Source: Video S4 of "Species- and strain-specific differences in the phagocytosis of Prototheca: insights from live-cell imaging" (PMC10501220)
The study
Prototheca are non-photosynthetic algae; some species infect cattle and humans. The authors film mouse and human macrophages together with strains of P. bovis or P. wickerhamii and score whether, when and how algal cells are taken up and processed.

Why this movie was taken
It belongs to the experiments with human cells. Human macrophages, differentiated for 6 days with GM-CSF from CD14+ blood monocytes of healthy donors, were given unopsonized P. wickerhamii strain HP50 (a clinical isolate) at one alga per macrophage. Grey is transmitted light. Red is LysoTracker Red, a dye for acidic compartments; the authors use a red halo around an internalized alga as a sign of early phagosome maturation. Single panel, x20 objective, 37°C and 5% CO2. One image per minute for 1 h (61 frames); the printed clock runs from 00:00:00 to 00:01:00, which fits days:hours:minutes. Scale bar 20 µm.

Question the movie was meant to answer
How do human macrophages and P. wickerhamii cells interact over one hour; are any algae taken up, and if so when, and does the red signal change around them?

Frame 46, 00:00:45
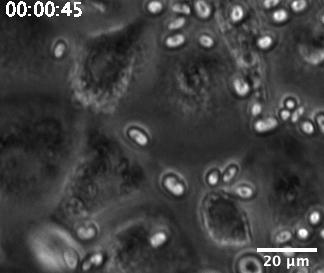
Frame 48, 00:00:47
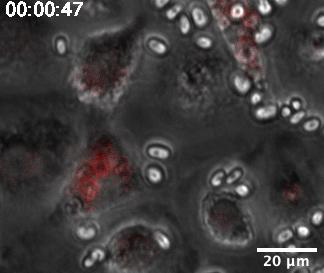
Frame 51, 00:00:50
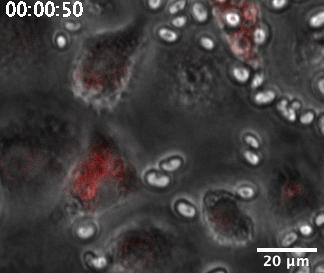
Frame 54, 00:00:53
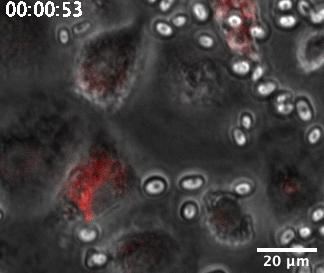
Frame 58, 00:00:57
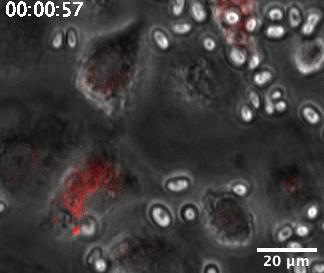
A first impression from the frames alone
An acidic compartment reaches an alga before the alga's final loss of refractility. Seen: the alga loses its dark outline at frames 45-46. A narrow LysoTracker streak points toward it from about frame 52. A compact spot then separates from the streak and reaches the alga by frames 57-58, and only at frame 59 does the alga become a dark-centred ring. Established: phagosome acidification is usually treated as following closure, although endolysosomes contact nascent phagosomes during uptake of antibody-coated particles. Inference: lysosomes may be delivered locally to an unopsonized alga that is still being enclosed and may supply membrane to finish it. The spot touches one side and is not a halo. Signal before frame 47 is missing, so the true start of delivery is unknown.

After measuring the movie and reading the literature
Acid-dye spot reaches an alga being engulfed
In the one uptake event of this movie where it could be tested, a streak and then a spot of acid-marking dye reached the side of an alga one to three minutes before the alga was visibly drawn into the human macrophage, but whether the cell had already sealed around it cannot be told.

The deciding test cannot be run: nothing in these movies shows when the macrophage sealed around the alga. What follows rests on one event.

A macrophage at the lower left takes in a P. wickerhamii cell during the last quarter hour, and the reader's sequence of images holds. The alga's dark outline, present nearly all round until frame 43, falls to a quarter of directions at frame 45, first on the side facing the macrophage; a weak lower rim lasts to about frame 53, with noise after that. At frame 52 red signal facing the alga more than doubles in a minute. Part of that step is shared, since three other cells rise by 16 to 53%, but most is local. The red tip advances, and a compact spot separates at frame 56, meeting the alga's left flank at about frames 55-57. At frames 58-59 the alga moves inward and becomes a dark-centred ring. The spot stays at its outer side and no full halo forms by frame 61.

The meaning is open. "Loss of refractility" is optical, and there are two optical steps. If the first marks closure, this is ordinary lysosome delivery to a new phagosome, with a delay in the range of the authors' six minutes for opsonized cells of this strain in mouse macrophages, although theirs is time to a halo. If the second does, lysosomes met an open cup. The first is the more economical. No fusion or membrane supply is visible.

Several measurements go against a special delivery. In the companion human movie red spots sit in a cell tip with no alga. Of four uptake events there, three were diffuse, late or ambiguous. In the fourth, red rose more on the cell-facing side (by 23-27) than elsewhere (by 4-17), but every side rose, and an older red phagosome lay on that side. An older red phagosome also lies beside the streak in the main movie. Red before frame 47 is missing for a technical reason.

The paper does not describe the event: it times only halos after closure and gives no dye timing for human cells. The general phenomenon is established: lysosomal proteins reach forming phagosomes within four minutes in macrophages fed large antibody-coated beads, and lysosomes travel to cups around beads without antibody in epithelial cells.

Verdict: real sequence, one event, order relative to closure unresolved. At most a new host-alga pair for a known process; low interest without a closure marker and more events.

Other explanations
Shares are exclusive of each other and of the 45% above.

1. Coincidence: red compartments reach moving cell edges anyway (about 25%). For: in Video S3 a cell tip with no alga holds spots of 41-73 above background at frames 30-90; in S4 the cell itself shifts to the lower left; in 3 of 4 S3 events there was no clear directed spot before intake. Against: most of the frame-52 rise lies in the alga-facing streak.

2. Delivery to a cup that is still open, the reader's idea (about 15%). For: one-sided, staged rim loss. Against: no test of closure; no repeat that shows it.

3. Rearrangement or tubulation of the older red phagosome near (87,192) (about 10%). For: its ring is visible at frames 47-50 and merges into the streak at 52-53. Against: rings are visible again later; 1-min sampling cannot link them.

4. Overlap in depth (about 5%): not excluded by one focal plane.

Artefact: global gain cannot explain all of the streak, because other regions change by -8% to +53% against +134%, but it probably contributes. The onset at frame 47 is an artefact.

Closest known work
Nearest opened: PMC6978423 (passages). In live RAW264.7 macrophages Lamp1, Syt VII, TRPML1 and BK reach forming phagosomes within 4 min during uptake of 4.5 µm IgG beads, and large-particle uptake depends on lysosomal exocytosis. Same: lysosomes at a large particle during uptake by macrophages. Differs: IgG beads, membrane markers, perturbations, many events.

PMC10356898 (opened, passages): late endosomes/lysosomes move to the base of forming cups, live, around phosphatidylserine beads in RPE1 cells. Same: delivery before completion without antibody. Differs: epithelial cells, beads.

PMC5897098 (abstract start only): incompletely sealed Candida phagosomes in macrophages.

Left as new: only the pairing of primary human macrophage and Prototheca, in 1 event. No search was made specifically for Prototheca and lysosomes.

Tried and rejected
Global red step as sole cause of the streak: rejected, but a shared part (+16 to +53% in three other cells) remains. Full red halo by octants: absent. Second S4 cell: algae rest at the tip of the upper-right cell in frames 47-61 with no separated red spot, uptake status unclear, so neither for nor against. S3 events: diffuse red then halo, red mostly after the alga is inside, slow build-up beside two algae. Fourth S3 event: from frame 17 to 29 the two cell-facing sectors rise by 23 and 27, but the other four also rise by 4 to 17, an older red phagosome lies on that side, and dye brightens across that movie; the first version of this report wrongly called the far side flat. S5 also has a sudden late red onset. First frame-statistics script failed on an import and was rerun.

